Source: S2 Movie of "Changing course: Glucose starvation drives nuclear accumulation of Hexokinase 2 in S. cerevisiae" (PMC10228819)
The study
The authors use live-cell confocal microscopy, genetics and biochemistry in budding yeast (Saccharomyces cerevisiae) to ask where the glucose-phosphorylating enzyme hexokinase 2 (Hxk2) is in the cell at different glucose levels, and what controls this.

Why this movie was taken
It is the free-GFP control for a photobleaching (FRAP) experiment on Hxk2-GFP. BY4742 cells express GFP not fused to any protein (green), from a CEN plasmid with the TEF1 promoter. By the methods, cells were incubated in low glucose (0.05%). The nucleus was located with a red marker (mScarlet), not visible in the frames shown, and bleached with a 1 s pulse of 488 nm laser. A neighbouring cell not targeted by the laser served as reference for bleaching by repeated imaging. Images were taken before bleaching, immediately after, then every minute for 20 min; the 22 frames fit this. Single panel; no clock, scale bar or mark on the bleached cell in the frames shown.

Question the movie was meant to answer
After the nuclear GFP is bleached, does the nuclear signal change over time, and how fast?

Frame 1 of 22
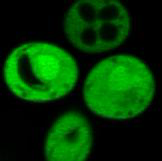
These budding yeast cells hold free GFP at a steady state between cytoplasm and nucleus, which exchange through the nuclear pores. GFP carries no targeting signal and, at about 27 kDa, is small enough to diffuse through the pores without a transport receptor. Hxk2-GFP, at roughly 80 kDa, should cross less easily, so this control shows how fast an unattached, passively moving protein equilibrates.

In the cell on the left, GFP fills the cytoplasm and is brightest in a round body cupped by a dark, crescent-shaped vacuole. That body is most likely the nucleus, though the mScarlet marker is not visible here to confirm it. Its brightness need not mean active import or binding; probably the nucleoplasm simply has less volume taken up by organelles and ribosomes. The neighbour to the right has a fainter, similar region. Vacuoles exclude GFP, as the four dark lobes in the uppermost cell show, because their membrane has no such pores. That cell is also dimmer overall, probably through plasmid copy-number or expression differences.

No nucleus looks depleted, which fits the pre-bleach state. Bleaching will destroy fluorescence without removing protein, so any nuclear recovery should report unbleached GFP entering from the cytoplasm.

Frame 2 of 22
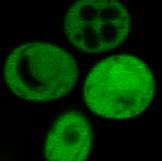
The laser pulse has destroyed GFP fluorescence in the left cell, which identifies it as the bleached cell and supports the reading of its round bright body as the nucleus. That nucleus has lost about 60% of its signal, going from about 1.35 times the peripheral cytoplasm to roughly level with it, so its usual excess of fluorescent GFP is gone.

The cytoplasm has also lost nearly half its signal, even beyond the vacuole. The beam probably bleached cytoplasm above and below the nucleus, while mobile GFP diffused through the illuminated region, and some may have crossed the pores during the 1 s pulse. Bleached and unbleached molecules may therefore already have partly mixed, leaving a shallow nuclear deficit relative to the usual balance and a smaller fluorescent pool for recovery.

The neighbours lose only a few percent, so imaging alone does not explain the drop. The right-hand cell keeps its brightness and its nuclear excess, while its vacuole profile differs slightly, probably from a small focus shift or organelle movement.

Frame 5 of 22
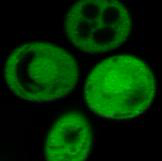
Free GFP has re-entered the bleached nucleus and restored its usual excess over the cytoplasm, again about 1.35 times. The nucleus was already clearly brighter than its surroundings at the first one-minute time point, then barely changed through three minutes. Most exchange therefore finished within the first minute, and one-minute sampling gives only an upper limit on its duration. This fits passive diffusion through the pores, which in other work unfused EGFP crosses in both directions, more slowly than it moves within either compartment (PMC5388937).

The bleached cell's peripheral cytoplasm is slightly dimmer than just after the pulse, as expected if it supplied the nucleus. Both compartments stay below their pre-bleach level because bleached GFP remains in the pool, so the plateau does not imply an immobile fraction. New synthesis and GFP maturation should be too slow to explain the jump.

The right-hand neighbour's nucleus shows no comparable dip and rise. In the uppermost cell, the vacuole lobes keep shifting, so changing dark profiles there reflect organelle movement, not GFP transport.

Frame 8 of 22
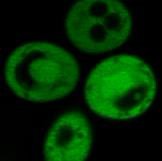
Free GFP in the bleached cell stays at its new balance between nucleus and cytoplasm from about three to six minutes after the pulse. The nucleus remains brighter than its surroundings, with no slow second rise that would suggest a large, slowly exchanging pool. Exchange presumably continues in both directions, but with the fluorescent and bleached molecules already mixed, it produces no net change. Neither compartment climbs back toward its pre-bleach level, so new GFP adds little on this timescale.

The vacuoles are what change most. The uppermost cell goes from four lobes in the plane to three, and the right-hand cell's vacuole becomes a broad, GFP-free profile containing a small GFP-positive spot, probably cytoplasm in a fold or between lobes rather than GFP taken into the lumen. Lobes moving through the plane could explain this without fusion. The right-hand nucleus also changes outline but stays brighter than the cytoplasm, so its GFP distribution appears unchanged.

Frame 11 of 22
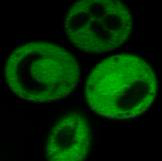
Free GFP remains at its plateau in the bleached cell from about six to nine minutes after the pulse, with the nucleus still brighter than the cytoplasm and no delayed recovery. The vacuolar crescent shifts around the nucleus without altering that balance, so the GFP distribution does not depend on where the vacuole lies.

In the right-hand cell, the GFP-positive spot lies at the opposite end of the vacuole within a minute and is gone from the plane a minute later. If it is one object, that mobility weakens my earlier reading of a cytoplasmic fold and favours a small parcel of cytoplasm drifting in the lumen. An autophagic body is possible but not the obvious choice, because in wild-type yeast these usually break down almost at once inside the vacuole (PMC9700044). It may have left the plane or broken down; the frames cannot distinguish these.

The uppermost cell again shows four lobes within a minute, which supports movement through the plane over fusion for the earlier drop to three.

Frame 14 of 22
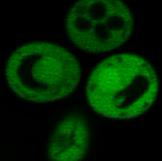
Free GFP in the bleached cell holds the same nucleus-to-cytoplasm balance from about nine to twelve minutes after the pulse, as does the right-hand reference cell. That stability argues against a second, slower exchange process large enough to see.

The vacuoles keep rearranging. In the right-hand cell, a GFP-positive patch is again present at the end of the vacuole where the spot was last seen, after about four minutes out of the plane. If it is the same structure, it had left the plane rather than broken down. The patch is now larger, nearly as bright as cytoplasm and close to the vacuole's edge, so a cytoplasmic fold or a gap between lobes is again as plausible as the drifting parcel I favoured earlier.

In the lowest cell, the vacuole profile shrinks stepwise over three minutes until GFP-containing cytoplasm fills most of its place. The cell's own profile shrinks and dims over the same minutes and its edge softens, so the cell is probably moving out of focus rather than its vacuole losing volume. The uppermost cell's left lobe fades and returns, again fitting movement through the plane.

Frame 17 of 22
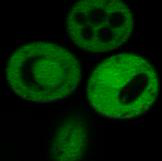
Free GFP in the bleached cell keeps its nucleus-to-cytoplasm balance from about twelve to fifteen minutes after the pulse, so exchange through the pores presumably continues with no visible net flow. By fifteen minutes its nucleus stands out more sharply because a dim, GFP-poor band continues from the vacuolar crescent around much of it. This band is probably out-of-focus vacuole, perhaps with perinuclear ER, which also excludes cytosolic GFP. The clearer edge therefore need not mean more GFP has entered.

The right-hand cell's vacuole is indented, mainly from one side, for two minutes, with GFP as bright as the cytoplasm in the notch, and then becomes a smooth oval. The notch could lie between joined lobes or be cytoplasm folding into the vacuole; fusion, relaxation or simple rotation could account for the oval. The GFP-positive patch disappears, and at most a faint trace is present at fifteen minutes, so its identity stays open.

The uppermost cell shows a fifth vacuole lobe in the last minute, either by fission or, more likely given its earlier comings and goings, by movement into the plane. The lowest cell fades further as it leaves focus.

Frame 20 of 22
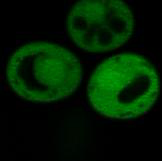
Free GFP in the bleached cell keeps its nuclear excess from about fifteen to eighteen minutes after the pulse, with no late recovery. The dim band around the nucleus largely clears within a minute while the nuclear excess persists, supporting my view that the sharper edge did not mean more GFP had entered. The reference cell's nuclear region also stays brighter than its cytoplasm.

In that cell, a round GFP-positive spot appears inside the vacuole at sixteen minutes, ringed by lumen in this plane, and is gone a minute later. It is wider than the spot seen earlier and nearly as bright as the cytoplasm, and it lies near where the vacuole was notched two to three minutes before. An infolding cut in cross-section is therefore at least as likely as a drifting parcel of cytoplasm.

The uppermost cell's five vacuole lobes rearrange abruptly after sixteen minutes, and a rounded, GFP-rich region, probably its nucleus, takes the place of an upper lobe. The lowest cell loses most of its remaining signal over the same minute, leaving only a haze. Its earlier shrinking and blurring suggest it is leaving the focal plane, although the abruptness means lysis cannot be excluded.

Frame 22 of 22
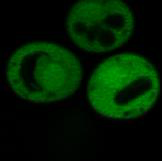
Free GFP ends the movie at the same balance, about twenty minutes after the pulse, with the bleached cell's nucleus still about 1.3 times as bright as its cytoplasm. In its last two minutes the bright nuclear disc becomes smaller, and a region of intermediate brightness separates it from the vacuolar crescent. The nucleus has probably shifted so that the plane cuts it nearer its edge; the intermediate region could be cytoplasm or the denser nucleolus, which a nuclear marker could help distinguish. A smaller profile alone does not mean GFP has left.

The right-hand cell's vacuole lengthens in the plane without a GFP-positive spot, and the uppermost cell's left lobe blurs and returns, so the vacuoles remain mobile.

Overall, nuclear GFP recovers within the first minute and its balance with the cytoplasm then holds, while both compartments fade by about a fifth. The unbleached reference cell fades by a similar fraction, so this slow loss is mostly bleaching by repeated imaging, not export. The pores therefore remain passable to small proteins after bleaching. In the companion Hxk2-GFP movie the bleached nucleus stays dark for the full twenty minutes; its larger size, binding or regulated transport could explain that, and this smaller control cannot separate them.

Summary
Free GFP spreads through cytoplasm and nucleus but stays out of the vacuole. It has no targeting signal and, from other work, diffuses through nuclear pores in both directions (PMC5388937). Before bleaching, the left cell's presumed nucleus was its brightest compartment, about 1.35 times the cytoplasm. Just after the 1 s pulse (frame 2), the nucleus had lost about 60% of its signal and was roughly level with the peripheral cytoplasm. The cytoplasm had also lost nearly half, probably because the beam crossed it and GFP moved through the beam. By one minute (frame 3), the nucleus was again about 1.37 times the cytoplasm, and the ratio stayed near 1.3 to 1.4 to twenty minutes (frame 22). Both compartments stayed below their pre-bleach level, as expected when bleached molecules remain in a shared pool and little new GFP matures, and both then faded slowly by about a fifth. The reference neighbour, which showed no matching dip and rise, faded by a similar fraction, so this is mostly bleaching by imaging. Vacuoles kept moving and changing profile without altering the nuclear excess. The lowest cell shrank, blurred and dimmed from about nine minutes and lost most of its remaining signal between sixteen and seventeen minutes, probably by leaving focus, although lysis is possible.

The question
Yes: nuclear GFP recovers relative to the cytoplasm within the first minute, then the balance holds steady. Frames 1 to 3 show the excess, its loss and its return; frames 3 to 22 show the plateau. In the companion Hxk2-GFP movie, imaged on the same schedule, the bleached nucleus falls to about a tenth of the neighbour's signal and reaches only about a fifth by twenty minutes. Free GFP thus shows that a 1 s pulse does not in itself seal the pores to small proteins. The movie answers the first half clearly, but the speed only partly. One-minute sampling gives an upper limit, not a half-time, and the pulse removed much cytoplasmic GFP, leaving a shallow nuclear deficit. Incomplete return to the original brightness does not show an immobile fraction. The nucleus is inferred without its marker, focus shifts affect brightness, and one bleached cell gives no measure of variation.

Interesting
1. Untargeted GFP returned to a nuclear excess rather than to equality. Nucleoplasm may simply offer more accessible volume than crowded cytoplasm; in other work it is less dense than cytoplasm in organisms from yeast to human, at a ratio of about 0.8 (PMC12356907). I am confident of the excess, less so of the cause. Inert fluorescent proteins of several sizes, measured in 3D with a nuclear marker, would test this.

2. The bleached cell's vacuole cupped its nucleus for nearly the whole movie. This could be an extended nucleus–vacuole junction, which in other work expands when glucose is limited (PMC12669968), or just crowding. The intermediate region between them in frames 21 and 22 could be nucleolus. I hold both weakly; tagged Nvj1 and a nucleolar marker, in high and low glucose and in *nvj1Δ* cells, would test them.

3. GFP-positive spots came and went within the right-hand cell's vacuole profile. The early small spot moved from one end toward the other, as a drifting parcel might; the late one was larger, as bright as cytoplasm and close to an earlier notch, as an infolding might be. Autophagic bodies usually break down almost at once in wild-type yeast (PMC9700044), which makes that reading less likely. I am unsure whether it is one object. Fast z-stacks with a vacuole-membrane dye, in wild-type and *atg1Δ* cells, would help distinguish them.

